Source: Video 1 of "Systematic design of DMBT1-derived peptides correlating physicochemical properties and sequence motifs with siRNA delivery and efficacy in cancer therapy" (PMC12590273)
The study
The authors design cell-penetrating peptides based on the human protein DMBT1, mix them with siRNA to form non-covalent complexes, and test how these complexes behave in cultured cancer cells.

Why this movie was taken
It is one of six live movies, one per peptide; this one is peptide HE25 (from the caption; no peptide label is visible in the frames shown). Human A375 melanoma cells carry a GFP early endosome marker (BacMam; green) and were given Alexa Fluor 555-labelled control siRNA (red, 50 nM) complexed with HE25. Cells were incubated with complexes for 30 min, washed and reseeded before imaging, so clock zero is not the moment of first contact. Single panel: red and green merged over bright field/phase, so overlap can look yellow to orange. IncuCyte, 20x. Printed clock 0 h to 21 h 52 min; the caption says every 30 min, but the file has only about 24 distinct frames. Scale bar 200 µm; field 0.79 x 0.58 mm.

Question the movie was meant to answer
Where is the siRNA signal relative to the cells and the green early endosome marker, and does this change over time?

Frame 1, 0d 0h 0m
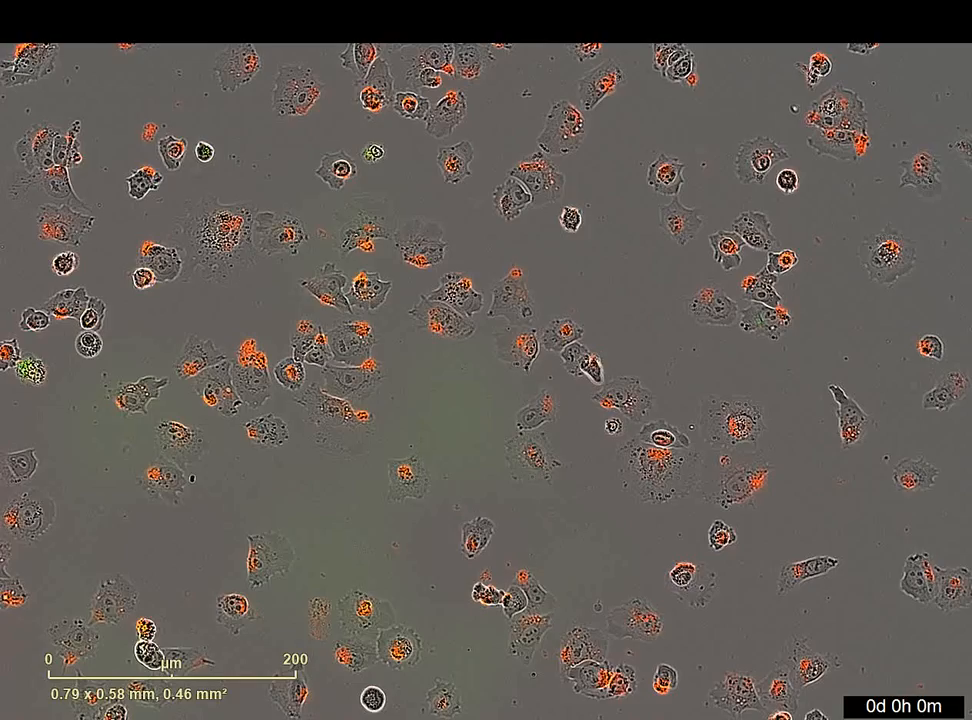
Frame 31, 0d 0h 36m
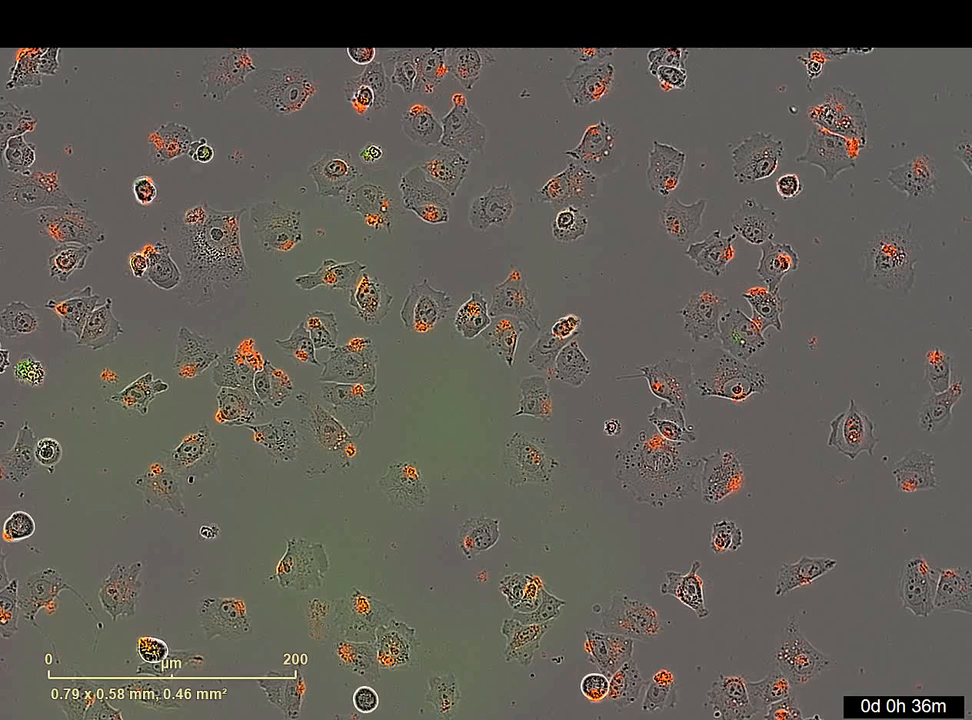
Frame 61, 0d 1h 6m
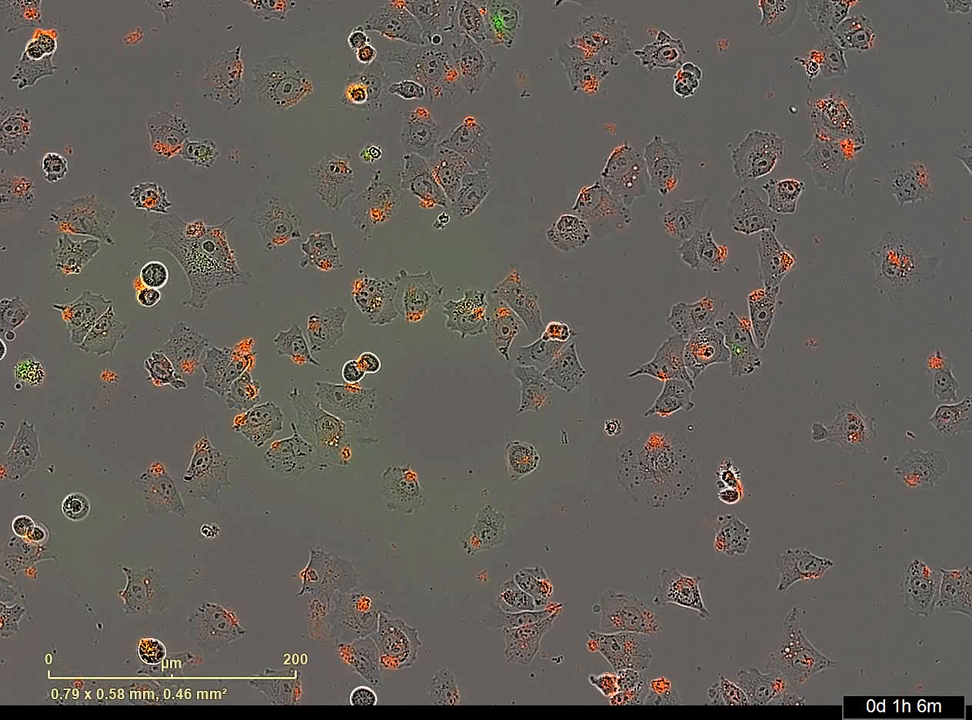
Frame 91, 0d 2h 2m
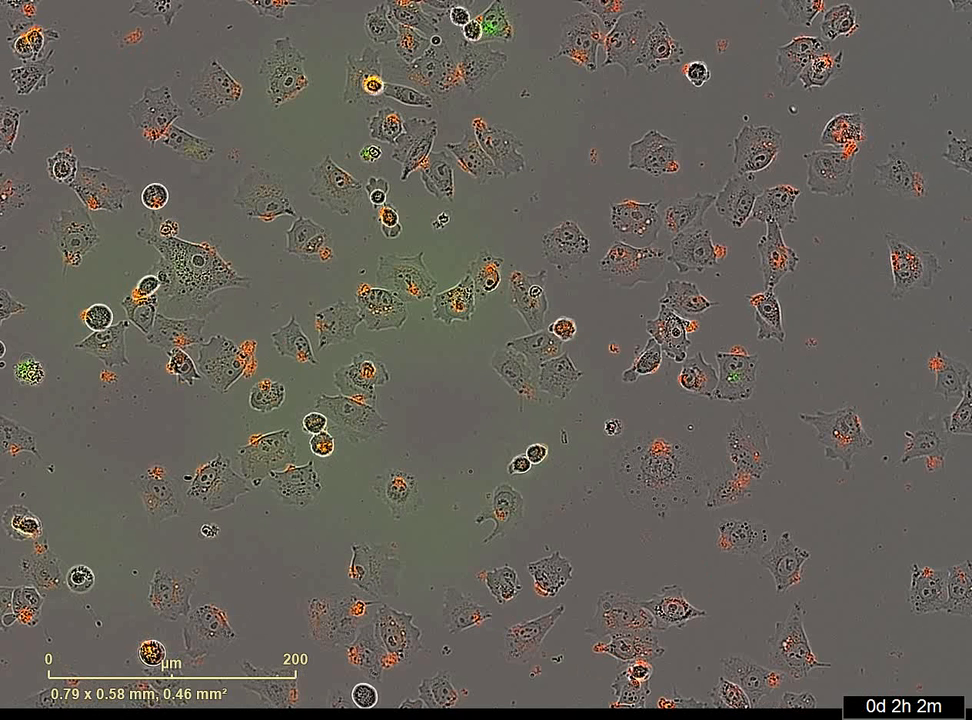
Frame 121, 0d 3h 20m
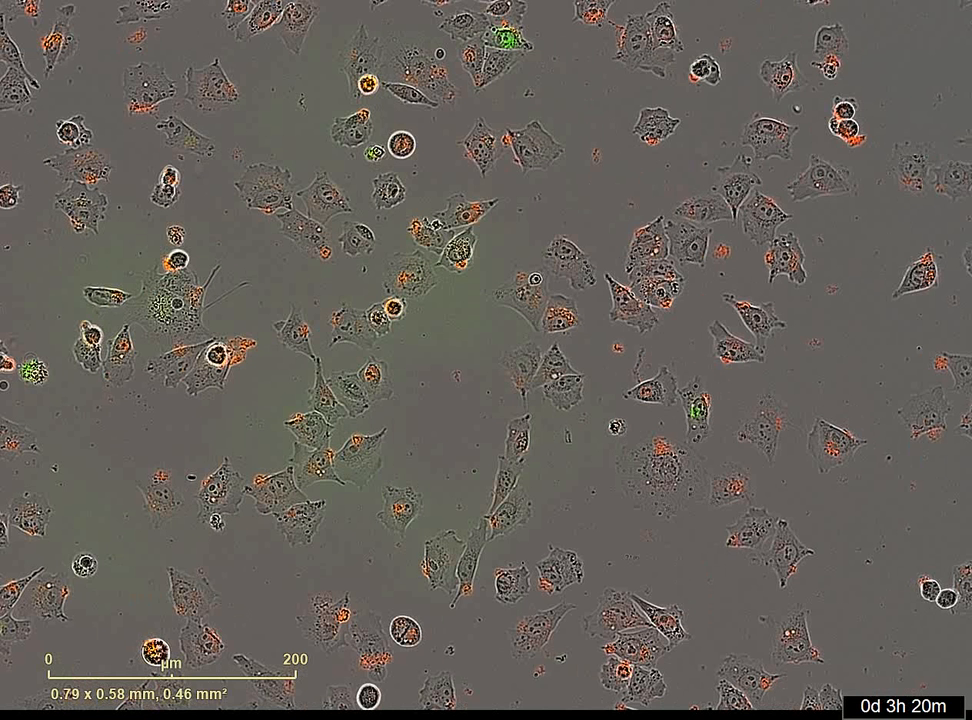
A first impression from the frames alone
Polar siRNA clumps may be surface caps that cells sweep to one edge and drop. Seen: from 0 h many cells carry one ragged clump at one pole, sometimes beyond the cell outline, and several such clumps stay behind when the cell leaves (3 h 20 min, 14 h 25 min, 19 h 59 min, 21 h 52 min). Established: cross-linked surface ligands can be carried by cortical flow into a cap in other cells. Inference: multivalent peptide-siRNA complexes may be capped and shed at the rear, so a clump near the nucleus need not be internal vesicles. This gives a mechanism for shedding and a reason for the apparent uptake without release.

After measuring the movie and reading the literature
Crawling cells trail siRNA clumps behind them
In one movie of melanoma cells given HE25-siRNA, the siRNA signal lay behind the moving cell in 60 to 73% of about 60 scored moves, and one clump was followed until it was left on the dish; whether these clumps are outside the cell was not tested and cannot be told from the movie.

What would decide this claim was not done and cannot be done from the movie: a surface quencher, heparin wash, confocal sections and actin or myosin inhibition. The claim I keep is about position.

The HE25 movie has 18 distinct images. Early cells carry compact, one-sided red clumps, some beyond the outline. In matched isolated cells, the red signal lay behind the cell in 60% of 62 intervals before a move and 73% of 63 after it; forward positions were 16% and 13%. Cutting the red area out of the cell body lowered the before-move figure to 55%, mean cosine -0.32, still beyond shuffling. Cells recur across intervals, and this is one field. One departure was followed, from over the nucleus to the edge, outside, and alone on the dish. The first reader's later departures were not checked one by one.

Several measurements cut the claim down. HE25 signal is no farther from the cell centre than randomly planted blobs, so it is non-central rather than edge-enriched. Its offset rises only between the first two images, so a population-wide sweep is not shown. Cell-free red objects hold at most 3.1% of red, and their number overlaps with controls. The signal moves with the cell, but so does CHP2R's.

Among the other five movies, none of the three measured showed rear position before a move, and CHP2R showed it after (-0.38, n=28). SREP4R is front-biased, so the method does not force a rear result. HR25 is central and TDHR is too dim. HE25 was prepared differently, was far brighter and needed a different threshold, so sequence and dose are confounded.

I favour sticky surface aggregate trailing at the rear, at about even odds. High Nile Red signal for HE25 fits this. Internal vesicles behind the nucleus remain a strong rival, and actin-driven capping is only one of the ways a surface aggregate could trail.

Fig. 8, the figure of this experiment, was opened. It shows clumps without comment, and the passages read infer internalisation from whole-image Pearson values. The nearest opened work is virus transport by actin retrograde flow. What remains new is the rear position of a peptide-siRNA signal in crawling cells, in one movie, with cause untested.

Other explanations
1. Internal vesicles lying behind the nucleus, with occasional loss of rear fragments or migrasome-like bodies (30%). For: puncta inside cells; overlap with green in the paper; riding with the cell. Against: SREP4R signal in the same cell line is central and front-biased; protrusion past the outline. Not excluded.
2. Passive trailing of sticky aggregate without cortical flow (about 20%, within the surface reading). Gaps between images of about 30 min to 2 h do not resolve transport.
3. Dish-anchored clumps that cells crawl away from (about 10% as main cause). Against: the red moves with the cell, ratio 0.86; but that median includes any internal signal, so anchored cases are not excluded individually.
4. Apoptotic bodies or debris: likely for some items, such as the ringed vesicular object near x 175, y 235. Does not fit clumps on most intact cells.
5. Measurement bias: cutting out the red area lowers -0.45 to -0.32, so part of the effect is bias; the same code gives the opposite sign in SREP4R.
6. Dose and preparation: HE25 was mixed 1 h at 50 C, the others 30 min at 37 C, and its early red signal is far stronger. I used threshold 25 for HE25 and 12 for the others in the direction test, so the difference between peptides is confounded with brightness.
7. Red-to-green bleed-through making surface signal look endosomal: not tested.

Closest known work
Nearest opened: PMC2518865 (passages). Papillomavirus particles outside HeLa cells are carried towards the cell body by actin retrograde flow, compared there with polyethylenimine-coated beads. Same: multivalent surface cargo on adherent cells. Differs: single particles on protrusions followed by entry; no rear clump or loss. Left as new: rear position of a peptide-siRNA signal relative to migration, and one observed loss.
PMC5335923 (passages): Tat-quantum dot trajectories cluster at membrane regions dependent on heparan sulfate; uptake needs actin. Differs: not tied to migration. It cites Ruan 2007 on Tat-quantum dots and vesicle shedding, which I did not open.
Abstracts only: PMC12849310, where surface particles on detached Dictyostelium do not move despite cortical flow, which speaks against assuming flow; PMC9786993, migrasomes on retraction fibres; PMC3187819, CADY-siRNA uptake by direct translocation.
Capping of cross-linked surface ligands is established knowledge. No search result described rear capping of peptide-siRNA complexes, but I searched only titles and abstracts and did not open every lead.

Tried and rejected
Edge enrichment: not supported, HE25 offset resembles random blobs. Progressive sweep to the edge: only a first-step rise, 0.50 to 0.64. Shedding as the main cause of red loss: not supported, at most 3.1% of red in cell-free objects. HE25-specific shedding rate: not shown, controls 1-5 objects per image against 2-10. Absence in every other peptide: rejected, CHP2R repeats the after-move bias. Riding with the cell as evidence for a surface clump: not discriminating. Phase-correlation drift jumped about 386 px late on and was replaced by a bounded search. Masks merge touching cells, so only isolated compact cells were scored.

